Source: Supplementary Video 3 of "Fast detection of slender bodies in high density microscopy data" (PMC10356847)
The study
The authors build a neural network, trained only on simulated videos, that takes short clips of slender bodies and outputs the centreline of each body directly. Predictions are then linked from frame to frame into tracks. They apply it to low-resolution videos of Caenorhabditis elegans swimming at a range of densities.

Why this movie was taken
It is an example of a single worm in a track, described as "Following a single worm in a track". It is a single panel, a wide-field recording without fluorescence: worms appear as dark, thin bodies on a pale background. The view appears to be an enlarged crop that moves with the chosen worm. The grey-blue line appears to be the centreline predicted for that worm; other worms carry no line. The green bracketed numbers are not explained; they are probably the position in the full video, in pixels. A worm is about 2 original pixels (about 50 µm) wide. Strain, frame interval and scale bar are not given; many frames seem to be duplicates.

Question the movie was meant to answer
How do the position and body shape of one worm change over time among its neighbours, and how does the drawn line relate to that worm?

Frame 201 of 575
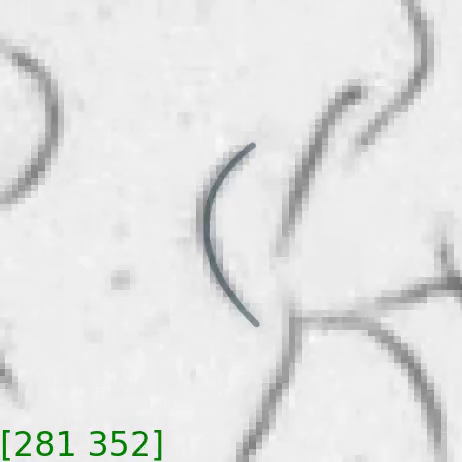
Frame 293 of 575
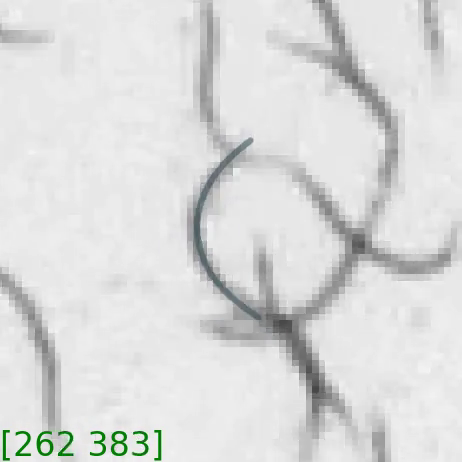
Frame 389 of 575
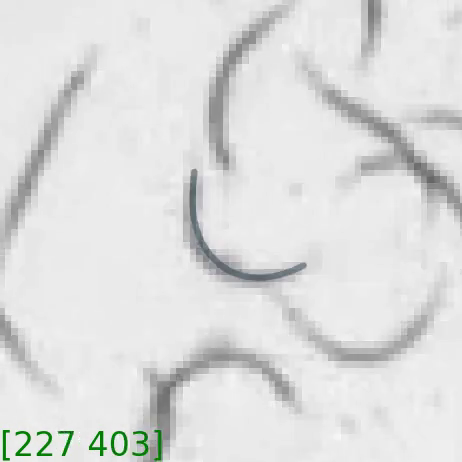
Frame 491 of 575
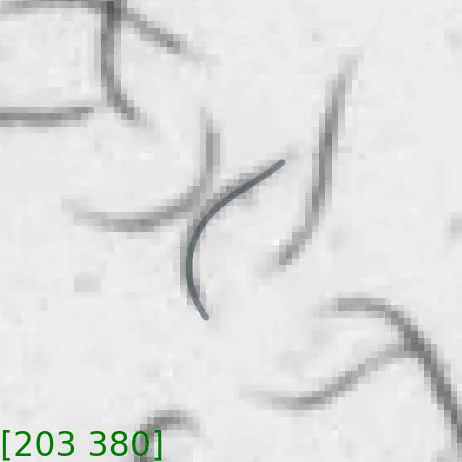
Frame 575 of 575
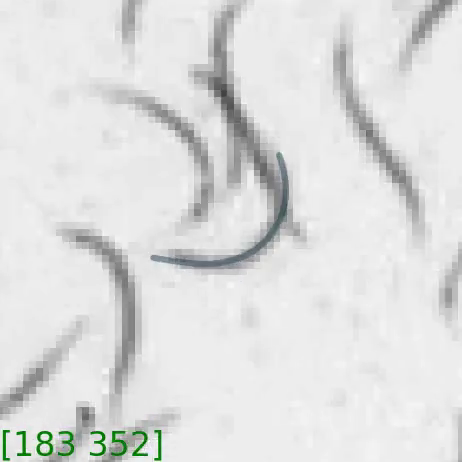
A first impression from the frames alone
The worm turns away from the flank touched by a neighbour, without reversing. The end of a neighbour reaches the tracked worm near frames 389–394 and meets its body again at 410. It stays close at 427, then lies across or along the rear at 443–476. It arrives on the outer side of the coming turn. From the bracketed positions, heading changes little from 345 to 394, then rotates by roughly 70° by 443. The deep bends (443) are concave away from the touched side. The summary names neighbours as one possible cause, but not this sidedness or this close timing. It could be a mechanosensory bias that deepens bends on one side while forward swimming continues, a passive push, or coincidence with intrinsic steering. Flank touch is classically linked to acceleration or reversal rather than graded steering, so a steering response in swimmers would be interesting. A gentler turn toward the same side had already begun, which weakens the causal claim.

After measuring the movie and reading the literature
Swimming worm's turn coincides with touching a neighbour
One swimming worm turned about 80 degrees while a neighbour lay against it, but this single event does not show that touch caused the turn, and 22 brief contacts in another movie showed no average turn away from the touched side.

The tests that could show a touch response cannot be run here: many long contacts, depth, and touch-insensitive worms. What can be seen is one event in one worm.

A worm swimming in a crowd makes a marked left turn while another worm lies against it. The first reader proposed that it turns away from the touched flank. The turn is real. That reading is not supported.

I read the position label and traced the drawn line through the movie. Averaged over beats, the body rotated left by 79° between frames 390 and 450, still swimming head first. The neighbour's end meets its right, outer flank at about frame 390 and stays on that side, with gaps, until 428. In 53 other beats the bend bias was -6 ± 11°. During the encounter it climbed to +48°, outside that range, and was gone by 491.

Three facts weaken the touch reading. First, slow left turning had begun at about frame 150. Second, the bias clears its background only at about frames 424-432, four beats after contact began. Third, from 431 the neighbour crosses the worm and its end lies in the inner hollow of the bend through 443-483, so the largest bias occurs with the neighbour on the side towards which the worm turns.

Video 2 gave a small test. In 22 one-sided end contacts from 18 tracks, 11 turned away; the mean was +2.6° over three beats (interval -3.9 to 9.5). The six longer ones gave -2.5° (-17.9 to 15.5). All were far shorter than this encounter. Large turns occurred without detected contact: 18 of 215 contact-free windows turned at least 60°, against 2 of 22 contact-rich windows.

My leading reading, intrinsic steering that overlapped with a long encounter, is only about 50%. Two results go against it. The fast rotation began at about 384-390, with contact and before the bend bias, and slowed as the bias peaked. Beating also slowed, from 8.5 to about 10 frames. These fit a mechanical push or entanglement, about 38%. Touch-guided steering is about 7%.

In the text and figures that I opened, the source paper uses this movie to show tracking through crowds and does not analyse contact. The nearest paper that I opened shows touch-channel mutants swimming differently among posts, not sided steering. What remains new is a single coincidence, with its cause untested.

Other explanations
1. Passive push or mechanical entanglement, about 38%. For: fast rotation and contact begin together at about 384-390; rotation precedes the bend bias; beating slows by about 1-1.8 frames; speed falls from about 0.42 to 0.28-0.36 px/frame at 443-479. Against: contact is intermittent and the bodies cross, so they may have lain at different depths; no average effect in 22 brief contacts. Force and depth not measured.
2. Touch-driven steering away from the stimulated flank, about 7%. For: outer-flank contact comes first. Against: the bias leaves background 4 beats later and peaks with the neighbour on the inner side; 11 of 22 Video 2 contacts turned away, as chance predicts. Not excluded for long contact.
3. Flow or gait coupling between close swimmers, about 4%. Beat slowing fits; the neighbour's phase was not measured.
4. Tracking artefact or identity switch, about 1%. The line stays on one body in all frames viewed.

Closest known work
Nearest paper opened: PMC2430527 (search passages and abstract). Worms swimming among posts; mec-4 and mec-10 mutants fail to sustain enhanced swimming. Same: body contact during fast undulation. Differs: fixed posts, speed rather than sided steering. Left as new: only one worm's turn during a long neighbour contact, cause unknown.
Abstract openings only, not opened: PMC4653917, gradual forward curves in acid avoidance by worms; PMC6054533, responses to time-varying touch-neuron activation; PMC6379388, worms forming collective networks; PMC3391229, trajectories from piecewise-harmonic curvature with abrupt changes.
A report on gait synchronisation of swimming worms is recalled from memory; searches in checks did not find it, so it is only a lead.

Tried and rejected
First centreline run gave no output; replaced by a check. First Video 2 contact detector used dark pixels beside the worm: 34 events, mean turn away -1.3° (-8.2 to 5.2), and contact-to-turn correlations of 0.08-0.10 with intervals spanning zero; its control with the previous turn was positive at one of three window lengths (0.22, CI 0.05 to 0.40). The picture check showed many events were not contacts, so all its results are set aside, including larger turns in windows it scored contact-rich (median 18° against 10°). Replaced by line-to-line distances; its pictures show mostly real meetings and some close approaches. Video 2 tracing covered 287 of 384 frames, and tracks break in crowded places, which loses long contacts. Main-movie correlation of contact side with bend bias was -0.19 overall, +0.09 outside the event. Cycle-averaged bias outside the event reached -42°, close in size to the event, probably at the end of the movie, where smoothing is least reliable. Tests that the claim needs and that could not be run: many long flank contacts, depth, touch-insensitive worms, neighbour beat phase.

